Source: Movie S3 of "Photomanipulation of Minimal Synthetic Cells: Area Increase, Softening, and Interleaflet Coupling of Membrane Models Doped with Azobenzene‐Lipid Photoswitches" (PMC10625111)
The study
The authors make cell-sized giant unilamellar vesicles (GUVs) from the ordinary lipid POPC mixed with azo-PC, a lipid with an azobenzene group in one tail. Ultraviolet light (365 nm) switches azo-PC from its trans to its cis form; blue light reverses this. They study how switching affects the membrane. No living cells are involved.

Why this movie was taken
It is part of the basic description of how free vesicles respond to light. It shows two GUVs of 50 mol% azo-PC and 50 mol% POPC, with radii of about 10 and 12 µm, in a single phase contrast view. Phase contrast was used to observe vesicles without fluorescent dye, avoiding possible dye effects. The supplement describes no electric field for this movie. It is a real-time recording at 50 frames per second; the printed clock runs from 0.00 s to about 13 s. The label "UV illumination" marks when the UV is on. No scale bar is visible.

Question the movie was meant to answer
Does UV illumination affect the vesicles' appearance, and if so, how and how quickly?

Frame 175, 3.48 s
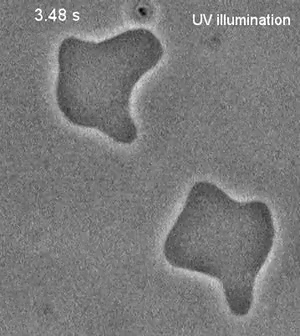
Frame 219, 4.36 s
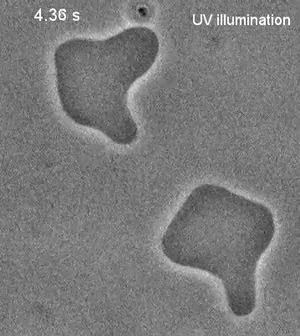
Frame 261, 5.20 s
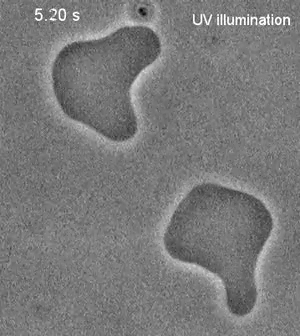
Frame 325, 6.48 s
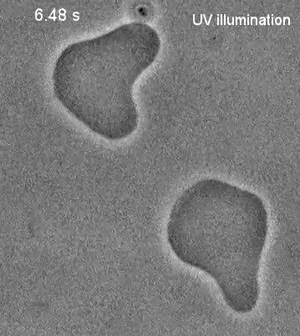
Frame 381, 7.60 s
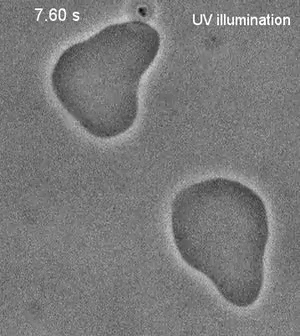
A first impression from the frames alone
Folds disappear under continued UV, leaving smooth vesicles that do not visibly account for the expected membrane area. Seen: contours are most folded at about 3.3-5.2 s, nearly convex by 8.40 s and smooth and almost round by 12.96 s, with UV still on. Cross-sections end 25-28% larger in area than before UV. Known or inferred: flattening a sphere to a simple ellipsoid of this width at fixed volume needs only about 2% extra area, while the notes cite roughly 15% for a field-stretched vesicle of the same composition. A simple ellipsoid holding 15% would have to be much wider. The rest could lie in a dimple on the top or bottom face, in submicroscopic tubes or buds, or in fluctuations. It may also be smaller here than in the field experiment. This suggests a second, slower stage in which visible slack is converted into hidden storage.

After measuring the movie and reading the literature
Light-folded vesicles smooth out; spare membrane unseen
Under constant UV, two of two artificial vesicles first buckled into lobes and then drew them back in, ending rounded and about 25% larger in outline, which seems too small to show all the membrane area that UV is known to create, although a view from one direction cannot prove that any is hidden.

UV bends the tail of azo-PC, which then takes more room, so a vesicle at fixed volume acquires spare membrane. The first reader noticed that the resulting lobes vanish while UV stays on and that the final outline looks too small for the new membrane.

What cannot be shown comes first. Locating the missing area needs depth images or a pull on the smooth vesicle, and neither exists for this movie. Hidden storage is therefore untested.

The smoothing is real in 2 of 2 vesicles: solidity falls from 0.99 to 0.83-0.85 and recovers above 0.975 at about 8 s; the outline ends about 25% larger. It repeats in S2 (50%) and in the large S1 vesicle (100%, dyed), and the POPC control shows nothing. The paper names it 'budding and bud re-adsorption', and Fig. S1 prints these vesicles smooth.

The arithmetic is right but depends on the starting shape. From a sphere, this outline implies 2-3% extra area, and shapes with bending and gravity agree. If the vesicles were already flattened as the one S6 vesicle was, it implies 5-6%; stronger initial flattening would give 10-17% and could close the gap. Expected values are 14-21% for individual 50% vesicles (Fig. S3) and 15-20% late in S6, though monolayers go as low as 8%. A deficit is likely in 3 of 3 free 50% vesicles, but its size is uncertain. The paper already warns that gravity-flattened vesicles look spherical, so outlines cannot give area.

The proposed conversion of folds into hidden storage is not demonstrated. As folds vanish the outline widens from 1.09-1.12 to 1.25, so at least part of the lobes feeds the body. Flattening along the viewing axis, perhaps with a dimple, is my preferred reading (about 60%). One fully framed small S1 vesicle passes from dumbbell to holed disc to central spot, and a cut-off neighbour looks similar, but that is pure azo-PC in one plane and may be rotation or focus. No S3 vesicle shows a dimple. The large S1 vesicle's rising centre-to-rim ratio mostly reflects a dimming rim. Short-wavelength undulations rise somewhat and may hold some area.

Inward nanotubes remain a live rival: PMC11187966 reports them for this mixture, with an expected-versus-apparent area comparison, under salt/sugar asymmetry absent here.

Verdict: observation confirmed, smoothing already in the paper, missing area a caveat of a known kind, its location undecided.

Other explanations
1. Submicroscopic inward tubes (about 15%). For: the same group reports internal nanotubes holding UV area in POPC:azo-PC 1:1 after 1 s. Against: attributed there to salt/sugar asymmetry; S3 has sugar on both sides, and its visible deformations point outward. Untested here.
2. Larger initial flattening, so little or nothing is missing (about 15%). A stretch of 1.2 gives 10-11%, 1.4 gives 15-17%. Against: one S6 vesicle indicates 1.07.
3. Area gain smaller in these vesicles (about 10%). For: monolayers read 8-16% at 50%. Against: individual vesicles 14-21%, 18+/-2% in PMC11187966.
4. Unresolved undulations (contributor). For: cis membranes are softer; modes q6-8 rise. Not noise-corrected.
5. Volume gain or leakage (unlikely). For: lower edge contrast. Against: S6 a*b^2 changes only 3-7%.
6. Artefact. Rejected for the smoothing: steady background, 2 of 2 vesicles timed to UV, repeat in S2, flat POPC control. Not rejected for the S1 confocal signs (focus, bleaching).

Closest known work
Nearest: PMC11187966 (opened): same lipid mixture, 18+/-2% gain, area stored in internal nanotubes, expected-versus-apparent area compared; differs in salt outside, dye, condensates. Source PMC10625111 (opened): re-adsorption and the projection caveat. Left as new: only the rough budget for free, dye-free vesicles in sugar, which does not locate the area. PMC6096984 (passages): water-soluble azobenzene, buds retracted by a second wavelength. PMC9780837 (passages): UV prolates, pearling, budding, less often invagination, reverting when UV stops. PMC9536078 (passages): photolipid doping, UV budding, reversed by green light.

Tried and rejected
Phase profile for a dimple ring: none; shade-off makes the centre uninformative. Contour modes: mixed, not decisive. First bending-plus-gravity solver diverged, discarded; repeat converged, constraint error below 1e-7. First POPC segmentation failed (solidity 0.7), replaced. S1 large-vesicle area stayed merged with a neighbour, not used; its rising centre/rim ratio (0.32 to 0.95) is downgraded because the rim dims. Closed sphere-in-sphere stomatocyte predicts 2-4% outline gain from a sphere, too small for S3.

